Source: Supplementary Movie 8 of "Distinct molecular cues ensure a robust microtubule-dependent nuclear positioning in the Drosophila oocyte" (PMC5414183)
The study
The authors film living, dissected Drosophila egg chambers in 3D to study how microtubules, and forces acting on the nucleus, control the position of the oocyte nucleus between stages 6 and 7 of oogenesis. They use laser nano-ablation to disturb these forces locally.

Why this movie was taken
Before nuclear migration, a two-photon femtosecond laser (860 nm, 40 ms per target, each ablated volume about 500 nm wide and 1 µm deep) was aimed at the cytoplasm between the oocyte nucleus and the posterior cortex. Long-term imaging was then done on a spinning disc confocal microscope. Green is Fs(2)Ket-GFP, a tagged beta-importin marking the nuclear envelope; red is PH-PLCδ1-RFP, marking the plasma membrane. No mutation or RNAi is mentioned. Single panel; the printed clock runs from 0.00 to 8.50 hr. Scale bar 10 µm. Orientation is not labelled.

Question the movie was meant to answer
After ablation at this site, what happens to the position of the oocyte nucleus over the following hours?

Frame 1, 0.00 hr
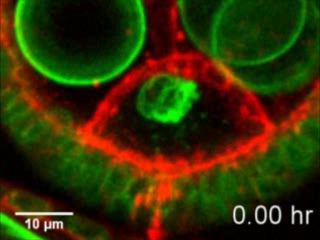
This is the posterior end of an egg chamber. The oocyte is a broad wedge outlined by PH-PLCδ1-RFP, which binds PI(4,5)P2 in the plasma membrane. Nurse cells, with their large, round Fs(2)Ket-GFP-rimmed nuclei, border its anterior side, and the follicular epithelium curves around its posterior side. The intensely labelled membranes in the epithelium at the far end are probably polar cells and stalk, which supports this orientation.

Between stages 6 and 7, the oocyte nucleus normally moves to an anterior corner, where it later helps specify the dorsal side through Gurken. Earlier work proposed that microtubules growing from centrosomes behind the nucleus push it forward. Cutting the cytoplasm between nucleus and posterior cortex should therefore locally disturb posterior forces and show whether the nucleus keeps its place and can still migrate.

Here the nucleus, about 10 µm across, has not reached a lateral corner. It sits near the middle of the oocyte's width, but closer to the nurse cells than to the posterior cortex, with roughly 7 µm of cytoplasm behind it. Fs(2)Ket-GFP is concentrated on its irregular posterior and lateral side, possibly reflecting envelope folding or importin enrichment; laser damage cannot be excluded. No lesion is identifiable, and one frame cannot show whether the nucleus has already shifted.

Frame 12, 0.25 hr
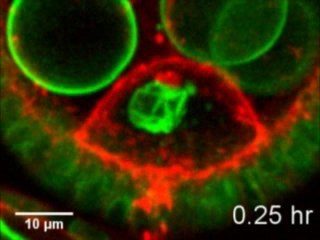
Fifteen minutes on, the oocyte nucleus keeps a near-central position and has not set off toward a corner. It shifts with the neighbouring nurse-cell nuclei, so most of its displacement belongs to the whole egg chamber. The cytoplasm behind it looks about 1 µm thinner, but the nurse-cell nuclei are cut at a different level, so a focal change could account for this. If the nucleus did settle backward, that would fit a weakened posterior push, but one interval cannot show it.

Fs(2)Ket-GFP now traces ridges across more of the nucleus, with a small knob on its anterior-lateral edge. This favours an indented, folded envelope over one-sided importin enrichment. In other work, microtubule pushing dents this nucleus; here rotation or resectioning could equally expose different folds.

PH-PLCδ1-RFP marks a dense patch against the anterior side of the nucleus and scattered cytoplasmic puncta, probably internal membranes or endocytic vesicles. The oocyte outline remains continuous, with no visible rupture.

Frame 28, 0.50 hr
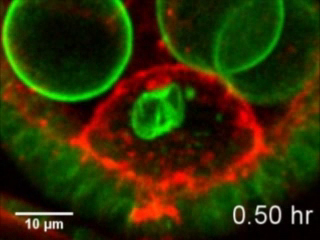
The oocyte nucleus is holding its place. The oocyte's anterior membrane, its posterior cortex and the neighbouring nurse-cell nuclei all shift posteriorly by about 1 µm, and the nucleus moves with them. Roughly 6 µm of cytoplasm remains behind it, so the apparent backward settling in the last interval has not continued. Either the remaining forces still balance, or the cut has healed or affected too few microtubules to matter; microtubules are unlabelled, so the frames cannot separate these.

The envelope does change. Fs(2)Ket-GFP outlines a narrower nucleus with a flattened oblique posterior-lateral face, fewer ridges and a shallow dip beneath the PH-PLCδ1-RFP patch. Continued microtubule pushing could reshape it this way, though rotation or a new optical section could too. The anterior-lateral knob now stands clear of the envelope, so it may be a separate importin-rich cytoplasmic body rather than a nuclear bulge, as I suggested earlier.

The posterior membrane looks more ragged, probably because it is sectioned obliquely, with no visible rupture.

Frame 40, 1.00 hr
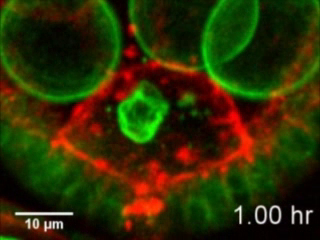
The oocyte nucleus still has not migrated an hour into the record. The whole oocyte moves sideways by about 3 µm and the nucleus travels with it, staying slightly off the midline, with about 6 µm of cytoplasm behind it. It has therefore neither dropped toward the posterior cortex nor chosen a corner, so any loss of posterior push is either small, compensated or repaired.

The nucleus is not mechanically quiet. Fs(2)Ket-GFP shows its flattened posterior-lateral face giving way to a tapered posterior end, with a narrow anterior point and angular sides. Changing microtubule forces or rotation could do this, but the nurse-cell nuclei are also cut differently, so resectioning contributes.

The former "knob" now lies well clear of the envelope, among smaller puncta, which strengthens its reading as a cytoplasmic body, possibly annulate lamellae, stacked membranes carrying nuclear pores. The PH-PLCδ1-RFP patch anterior to the nucleus looks smaller, while larger puncta appear elsewhere, perhaps through membrane trafficking.

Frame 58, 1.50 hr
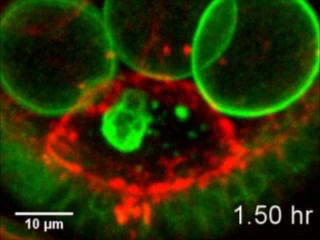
The oocyte nucleus still has not left for a corner, although it may have begun a slight sideways bias. Most of its displacement is shared with the oocyte and nurse-cell nuclei, leaving only about 1 µm toward the nearer lateral side. That is too small, with the focal level changing, to call migration. About 5 to 6 µm of cytoplasm remains behind it, so there is still no clear posterior collapse after the cut.

The envelope keeps remodelling: Fs(2)Ket-GFP now marks a rounded, thickened posterior side with internal folds, and a dimmer lobe extends toward the nurse cells. Continued pushing from behind could fold it this way, but rotation could too.

The importin-rich cytoplasmic body sharpens stepwise into a compact spot about 2 µm across, with smaller puncta between it and the nucleus. It may be condensing or simply coming into focus; shedding from the envelope is not shown. PH-PLCδ1-RFP marks a branched membrane near the posterior cortex, probably an infolding or internal membrane.

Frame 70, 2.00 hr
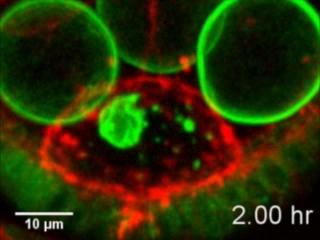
The oocyte nucleus shows its first suggestion of forward movement within the oocyte. Over this half hour, the posterior cortex and the two flanking nurse-cell nuclei shift posteriorly by more than 1 µm, while the nucleus ends slightly more anterior. The cytoplasm behind it therefore widens in two steps, from about 5.5 to 7.5 µm, and its anterior-lateral side now lies close to the oocyte membrane beside a nurse cell. It gains no ground sideways, so it has not reached a corner.

This argues against posterior collapse and would fit a surviving or recovered push from behind. However, the nurse-cell nuclei are sectioned differently, and cell-shape change could also contribute.

Fs(2)Ket-GFP now outlines a rounder, finely folded nucleus; its dim anterior lobe gives way to a sharp spur beside a cleft, consistent with a deformable envelope under load or with rotation. The cytoplasmic body is smaller, with puncta beside it, so continued condensation is not supported. The branched posterior membrane disappears by 1.75 hr, so it was transient or left focus.

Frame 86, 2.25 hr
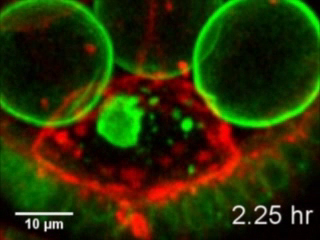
The oocyte nucleus pauses rather than extending the possible forward movement of the last half hour. It keeps about 7 µm of cytoplasm behind it, and its small sideways displacement is shared with the nurse-cell nuclei. The nearer lateral corner moves about 1 µm farther from it as the oocyte outline widens, so it gains no ground toward a corner. The position it reached is at least being held, which again argues against posterior collapse, though not for sustained directed migration.

Its envelope still changes shape. Fs(2)Ket-GFP fills the nuclear profile more evenly, and the sharp spur gives way to a serrated anterior edge above a flattened side facing the oocyte interior. Uneven cytoskeletal pushing could flatten and crease it this way; a section grazing the envelope is equally plausible. Nurse-cell envelopes also begin to yield: a small dimple and faint folds appear, on the faces turned toward the oocyte.

The membrane patch between the nucleus and the nurse cell has opened into a clear PH-PLCδ1-RFP ring, so it is probably a membrane-bounded pocket rather than a clump of vesicles. The importin-rich body persists and is rounder, so it is a stable structure rather than a brief fragment.

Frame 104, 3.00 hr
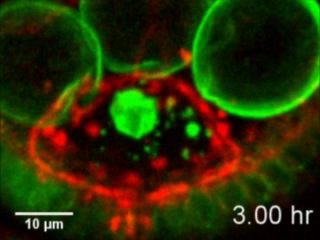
The oocyte nucleus moves within the oocyte, but toward the midline rather than a corner. It starts about 3 µm off-centre and is nearly centred by 3.00 hr, with most of the recentring between 2.50 and 2.75 hr. This reverses the slight lateral bias I suggested at 1.50 hr. The cytoplasm behind it widens from about 6.5 to 9 µm. The importin-rich body and right-left oocyte corners shift much less, so whole-chamber drift cannot explain the change, although cell reshaping and the focal level may contribute.

This fits a nucleus still pushed by opposing forces rather than one falling toward the cut; a surviving or rebuilt posterior push is probable, not shown. Fs(2)Ket-GFP traces a serrated envelope becoming flat posteriorly, then wedge-shaped, consistent with changing load or rotation.

The importin-rich body gains a small lobe, then rounds up, suggesting puncta can join it. The PH-PLCδ1-RFP pocket near the anterior-lateral membrane persists as a closed ring, perhaps a nurse cell–oocyte fold cut across, and folds deepen in the nurse-cell envelope beside it.

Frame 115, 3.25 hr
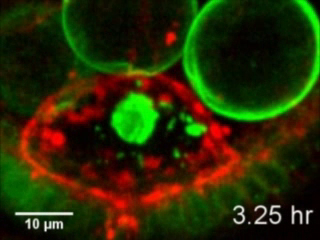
The oocyte nucleus holds its central position: it moves about 1 µm posteriorly, but the posterior cortex shifts nearly as far, leaving 9 µm or so of cytoplasm behind it. The anterior oocyte membrane barely moves, so the space in front of the nucleus widens slightly, which is too little to read as collapse toward the cut. Neither corner is approached; one simply extends about 1 µm outward as the oocyte broadens. Opposing pushes probably still hold the nucleus near the middle.

Fs(2)Ket-GFP shows the pointed posterior end rounding off, while a dimmer hollow and small bulges mark other faces. Shifting load or rotation could do this, but one nurse-cell nucleus has left the section, so resectioning contributes.

The importin-rich body elongates to about 3 µm toward a neighbouring punctum that is no longer separate, supporting merging, though overlap is possible. The PH-PLCδ1-RFP pocket changes outline but still surrounds a dark centre, so it is a lasting structure.

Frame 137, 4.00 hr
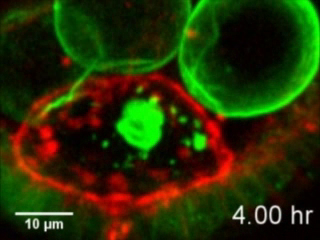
The oocyte nucleus leaves its near-central position and drifts about 2 to 2.5 µm toward the lateral side holding the importin-rich body, ending roughly 3 µm off the midline. It does so in two steps: it moves early, holds through 3.75 hr, then stays nearly put as the oocyte and nurse-cell nuclei shift the other way. It also settles about 1 µm, leaving 8 to 9 µm of cytoplasm behind it, so neither posterior collapse nor arrival at a corner is seen. The importin-rich body moves along with it, so cytoplasmic flow or oocyte rotation could contribute alongside unbalanced microtubule pushing. Having already recentred once, the nucleus may simply be wandering.

Fs(2)Ket-GFP shows a lobed, creased envelope with a short posterior projection from 3.75 hr, perhaps adjoining puncta. Nurse-cell envelopes newly crossing the section make some resectioning likely. The importin-rich body becomes compact again with separate puncta beside it, so my earlier suggestion of merging is weakened.

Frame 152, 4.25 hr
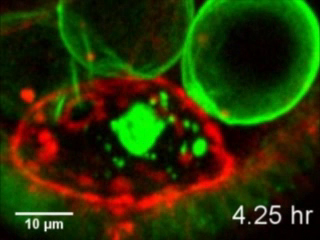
The oocyte nucleus pauses again, about 3 µm off the midline. It shifts a little under 1 µm posteriorly, but the importin-rich body and the nurse-cell nuclei move the same way by a similar or larger amount, so this is mostly shared movement. About 8 µm of cytoplasm still lies behind it. The sideways drift of the last interval has stopped without reaching a corner, which fits wandering better than directed migration, with opposing forces probably still near balance.

The envelope changes more than the position. Fs(2)Ket-GFP shows the lobed, creased nucleus becoming angular, with a bulge on each lateral side and a rounded posterior end. Redistributed microtubule pushing, rotation or resectioning could each do this. The posterior projection is gone and separate puncta lie nearby, favouring an adjoining punctum over an envelope extension.

The PH-PLCδ1-RFP pocket near the anterior-lateral membrane keeps its closed ring, now about two hours after it first stood out. A thin strand of nuclear envelope, probably a nurse-cell fold, runs toward it. This supports a nurse cell–oocyte fold, though the strand may only overlie it.

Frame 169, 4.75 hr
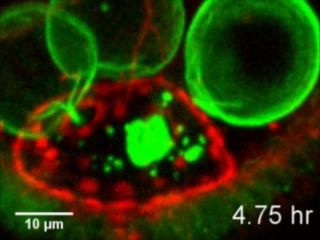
The oocyte nucleus moves again, this time backward and sideways. It holds its place relative to the oocyte through 4.50 hr. By 4.75 hr it has dropped nearly 2 µm, while the oocyte's anterior membrane and posterior cortex barely shift. The cytoplasm behind it narrows from about 8 to 6 µm, and it ends roughly 4 µm off the midline. This fits a temporarily weaker push from behind, or a stronger one from in front. Six micrometres is within its earlier range, so wandering remains more likely than collapse toward the cut.

Fs(2)Ket-GFP outlines a blockier nucleus, with an anterior notch between two points and flattened sides, as uneven pushing or rotation could produce. The importin-rich body elongates and moves toward the nucleus, so they approach each other rather than drift together.

Nurse-cell envelopes cross one another, as they have since the start, so the image probably combines several depths. They are also folding: a bright kink forms beside the PH-PLCδ1-RFP pocket, with pleats in the nurse-cell nucleus opposite, both on faces turned toward the oocyte. The strand at the pocket is therefore probably such a fold rather than an entry into it.

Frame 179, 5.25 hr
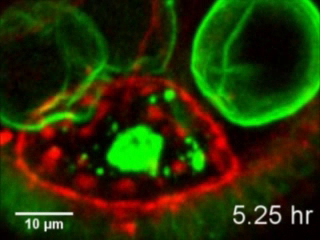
The oocyte nucleus recentres for a second time. It drops roughly 1.5 µm backward by 5.00 hr, then stops, while moving steadily back across the oocyte from about 4 to 1.5 µm off the midline. The importin-rich body does not follow, so the gap between them roughly doubles and simple drift or whole-oocyte rotation cannot explain the shift. About 5.5 µm of cytoplasm remains behind the nucleus, near the low end of its earlier range. This again suggests changing, opposing pushes, with a modest posterior bias but no collapse.

Fs(2)Ket-GFP shows the nucleus broadening posteriorly into a trapezoid, then losing its anterior notch as that side domes. A short posterior-lateral projection appears, possibly just an overlapping punctum.

The nearby nurse-cell nucleus becomes faceted, with lines across its interior, so the creasing spreads from the faces next to the oocyte over more of the envelope. A shared change in nuclear tension, perhaps from culture, could therefore contribute to folding alongside microtubule pushing.

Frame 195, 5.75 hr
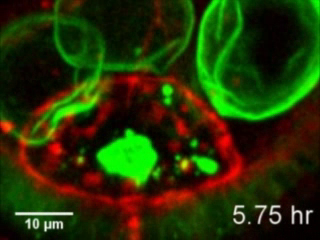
The oocyte nucleus moves backward again, in a smaller step than the one between 4.50 and 5.00 hr but one that brings it closest yet to the posterior cortex. Its posterior side first draws out into a point by 5.50 hr, then the whole nucleus drops, about 1.5 µm in total, while the posterior cortex and the neighbouring nurse-cell nucleus shift slightly anteriorly. The body ends about 4 µm, and its tip about 3 µm, from the cortex. A weakening posterior push or a stronger anterior one could do this, so my "modest bias" gains weight, but a late effect of the cut cannot be separated from wandering. Sideways it crosses to near the midline, with no corner approached.

The posterior-lateral projection becomes this tapered tip, so it was probably envelope, not the overlapping punctum I suggested. Fs(2)Ket-GFP also shows a new anterior knob, either a small bulge or an adjoining punctum.

The importin-rich body turns lengthwise toward the nucleus yet moves away from it, so the two are not carried together. Two anterior importin bodies meet but stay distinct, suggesting clustering without fusion.

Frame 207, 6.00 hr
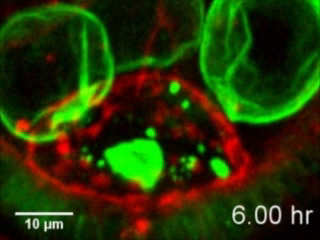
The oocyte nucleus continues its slow backward drift, without choosing a corner. Its sideways movement of a little over 1 µm matches the whole oocyte and the stalk-side membrane behind it, so it remains near the midline. It also drops nearly 1 µm while the posterior cortex barely moves, leaving the pointed tip only about 2 µm from it. A persistently weaker posterior push would fit, but a nearby nurse-cell nucleus also shifts slightly backward and several nurse-cell envelopes are cut differently.

Fs(2)Ket-GFP shows a smoother anterior side above the same tapered tip. The anterior knob has become a round, nearly separate body displaced along this face, while the tip keeps its orientation. It is therefore probably an adjoining importin-rich body; release from the envelope is possible but not seen.

The two anterior bodies separate to about 3.5 µm, so their contact was transient. The larger importin-rich body moves about 1 µm farther toward the lateral corner than the oocyte itself, consistent with local transport independent of the nucleus.

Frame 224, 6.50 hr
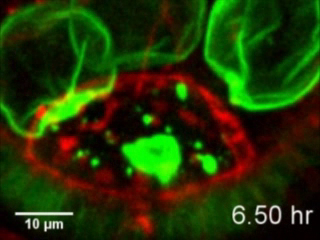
The oocyte nucleus swings sideways again, crossing the midline toward the side holding the importin-rich body. It moves almost 1 µm by 6.25 hr, then about 2 µm more, while the oocyte corners and posterior cortex shift by 1 µm or less. The importin-rich body moves the opposite way, so their gap roughly halves and bulk drift cannot explain the motion. The backward drift stops: the nucleus rises slightly, although its tip remains within about 2 µm of the cortex. Because the nucleus keeps its wedge shape and pointed tip, it is translating more than rotating, probably under changing lateral forces. A corner is still far off, so wandering remains the better reading.

The two anterior importin bodies touch by 6.25 hr and form one elongated body by 6.50 hr, so my "clustering without fusion" may be wrong, though overlap is possible. Fine puncta beside the nucleus give way to fewer, larger ones, and one now adjoins the main body like a tail, also favouring coalescence. The anterior knob no longer touches the envelope, supporting a separate body.

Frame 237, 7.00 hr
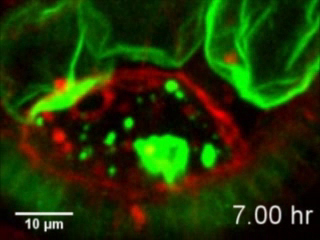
The oocyte nucleus moves farther toward the lateral side holding the importin-rich body, in a burst. Through 6.75 hr it only rides with the oocyte; over the next 15 minutes it advances about 3 µm while the oocyte corners shift up to 1 µm the same way, so a little over 2 µm of this is movement within the cell. It is now almost 5 µm off the midline, its largest offset yet, but still about 10 µm from the lateral corner. It does not rise toward the nurse cells: its tip nearly meets the sloping posterior cortex, so this is sliding along the posterior side rather than normal anterior migration.

An importin-rich body anterior to the nucleus lies about 4 µm the opposite way after the burst, if it is the same body. Nearby puncta do not move with it, so any cytoplasmic recirculation is local, and lateral pushing on the nucleus remains the simpler explanation.

The two anterior bodies are distinct again by 6.75 hr, so their apparent coalescence was contact or overlap. Near the nucleus, a punctum and the main body's tail disappear as that body lengthens, consistent with merging or a change of focus.

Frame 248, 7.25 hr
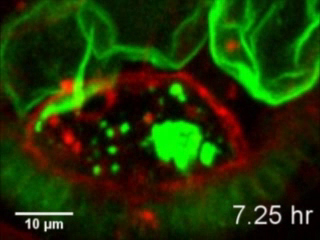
The oocyte nucleus leaves the posterior cortex and moves diagonally, about 2.5 µm toward the nurse cells and 2.5 µm farther toward the nearer lateral side. The posterior cortex and that lateral corner shift by well under 1 µm, so this is movement within the oocyte. About 2 µm of cytoplasm opens behind the tip, and the nucleus reaches its largest offset, almost 7 µm off the midline. This weakens my reading of sliding along the posterior side: the motion now has an anterior component, as migration requires, though the lateral corner is still about 8 µm from its edge.

A recovered posterior push is probable, but microtubules are unseen. The main importin-rich body stays put while the nucleus closes their 2 µm gap to a thin cleft, which argues against local bulk flow carrying both.

Fs(2)Ket-GFP shows a shorter, blunter tip with a notch beside it, consistent with relieved crowding against the cortex or a different section. Puncta on the opposite side rearrange without following the nucleus.

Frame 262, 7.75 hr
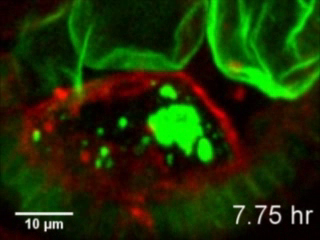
The oocyte nucleus keeps advancing toward the nurse cells, now without further sideways progress. It rises a little under 1 µm by 7.50 hr, then about 2 µm more, while the oocyte's anterior membrane stays almost fixed. The gap to the sloping anterior membrane shrinks from about 3.5 to 2 µm. The cytoplasm behind its tip also opens, to roughly 4 µm or more. It has not reached the lateral corner.

PH-PLCδ1-RFP now marks the posterior cortex as a faint, broad haze while the anterior membrane stays sharp, so the section probably grazes the posterior side and the distance behind the nucleus is uncertain. The approach to the anterior membrane is the firmer evidence. It would fit a restored net posterior push or a late start to migration, but tilt of the oocyte could contribute; microtubules remain unseen.

The main importin-rich body barely moves: the nucleus touches it at 7.50 hr, then slides past and separates, so contact does not tether or fuse them.

Fs(2)Ket-GFP shows the tip narrowing and tilting toward that body, consistent with slight rotation or trailing drag. The PH-PLCδ1-RFP pocket flattens and far-side nurse-cell envelopes drop from view, again suggesting resectioning.

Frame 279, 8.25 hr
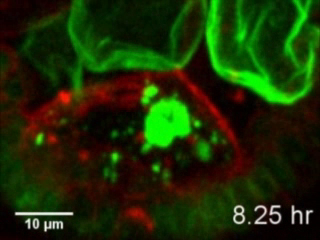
The oocyte nucleus loses lateral ground, so its advance toward a corner is not sustained. By 8.00 hr it swings back almost 2 µm toward the midline and rises up to 1 µm; by 8.25 hr part of that rise is lost. The oocyte corner nearer the nucleus hardly moves, so this happens within the cell. The gap to the sloping anterior membrane widens only from about 2 to between 2.5 and 3 µm, so the nucleus largely keeps its forward position. A restored posterior push could still explain that, but wandering under changing lateral forces, which I had played down, regains weight.

The importin-rich body nearest the nurse cells moves about 3 µm the same way, whereas the main body stays put, so any flow or transport is local. The main body also dims, by dispersal or by leaving focus.

Fs(2)Ket-GFP shows the posterior tip replaced by a notch, then a rounder nucleus, consistent with relaxed trailing drag, rotation or resectioning. The wider space behind it, about 6 µm, partly reflects this shape change and is measured to a posterior cortex that is now faint and blurred.

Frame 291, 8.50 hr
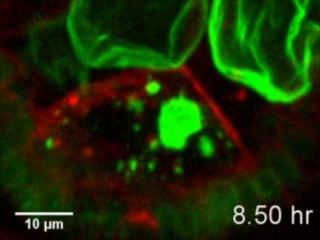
The oocyte nucleus recovers a little lateral ground but ends the record without reaching a corner. It moves about 2 µm toward the nearer lateral side, but much of that is shared with the oocyte, whose corners and cytoplasmic puncta shift 1 to 2 µm the same way. Its own gain is at most about 1 µm, seen as a narrower gap to the sloping anterior membrane. About 6 µm of cytoplasm remains behind it.

Fs(2)Ket-GFP shows the notch widening into a smooth hollow facing the main importin-rich body. Localised pushing, perhaps by microtubules, could indent it, though rotation remains possible. That body brightens again, so its earlier dimming was probably focus, not dispersal.

Over 8.5 hours, then, the nucleus stays mobile, dropping to the posterior cortex late and recovering, with no permanent collapse behind the cut. Redundant or rebuilt pushing forces are probable, but without an unablated control or labelled microtubules, neither the late drop nor the missing corner arrival can be assigned to the ablation.

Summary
The oocyte nucleus is a soft, mobile body. Other work suggests that microtubule pushes first centre it and then carry it to an anterior corner, usually by way of the anterior or lateral membrane and within about two hours (PMC10814754). Here Fs(2)Ket-GFP reports its envelope and PH-PLCδ1-RFP the oocyte membrane; microtubules and centrosomes are unlabelled. After the cut, the nucleus neither migrated promptly nor collapsed backward. Up to 4.25 hr it stayed mostly within a few micrometres of the midline, with about 5 to 10 µm of cytoplasm behind it, drifting and recentring. From 4.50 to 6.00 hr it moved backward, in its largest step by 5.00 hr, until its tapered tip lay about 2 µm from the posterior cortex. It then moved sideways from 6.25 hr and toward the nurse cells from 7.25 to 7.75 hr, before a small retreat. By 8.50 hr it lay off-centre, about 2 µm from the sloping anterior membrane but short of the corner. Its changing shape fits shifting forces, although rotation and resectioning also contribute.

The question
The nucleus kept no fixed position and reached no lateral corner within 8.5 hours. Its central position was broadly retained at first (0.00, 2.00, 4.25 hr), it approached the posterior cortex late (6.00 to 7.00 hr; see 6.50 hr), and it moved forward and sideways at the end (7.25 to 8.50 hr). The approach to the anterior membrane is well resolved, but the posterior cortex and far corner blur from about 7.25 hr. This could be the late first phase of a migration or more wandering, so delay and failure cannot be separated.

Companion movies of the same study help. In a chamber whose caption mentions no ablation, the nucleus meets the anterior membrane and nears the lateral side within about 4 hours; after ablation onto the nucleus, or between it and the anterior cortex, it still reaches a corner region, within roughly 7 to 10 hours. The absence of arrival here therefore fits impaired or delayed migration, in one chamber of uncertain stage. In a chamber cut at this site, Jupiter-GFP, which labels microtubules, refills the cut to nearly half its former level in under four minutes. A brief posterior shift could thus have passed before or between these 15-minute images, and the drop after 4.50 hr is hard to credit directly to the original cut.

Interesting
Nurse-cell envelopes are smooth at 0.00 hr, dimple on the faces toward the oocyte by about 2.25 hr, and are strongly creased by 6.50 hr. Similar creasing appears in the companion chambers, including the one with no ablation mentioned, so the cut at this site is not its cause. Volume loss, altered tension, pressure from the oocyte side or slow decline in culture remain possible; 3D nuclear volumes and a viability dye would test them.

Importin-rich bodies become prominent in the ooplasm and persist for hours, often moving independently of the nucleus. They are already present at the start of two companion movies, so they are probably a normal feature. They may be annulate lamellae, known to store nuclear pores in oocytes (PMC4967450), or importin aggregates. Identity and fusion are uncertain; nucleoporin labelling, electron microscopy and photobleaching could distinguish these.

A PH-PLCδ1-RFP ring near the anterior-lateral membrane, clear by 2.25 hr, lasts until about 7.25 hr, with a nurse-cell envelope fold beside it for much of that time. It is probably a nurse cell–oocyte membrane fold or neck; 3D membrane imaging with a ring-canal marker would test it.

The oocyte nucleus changes from a folded, partly hollow profile to an almost uniformly filled one, but its area hardly falls and about half of it is saturated late on, so neither compaction nor importin accumulation can be claimed.

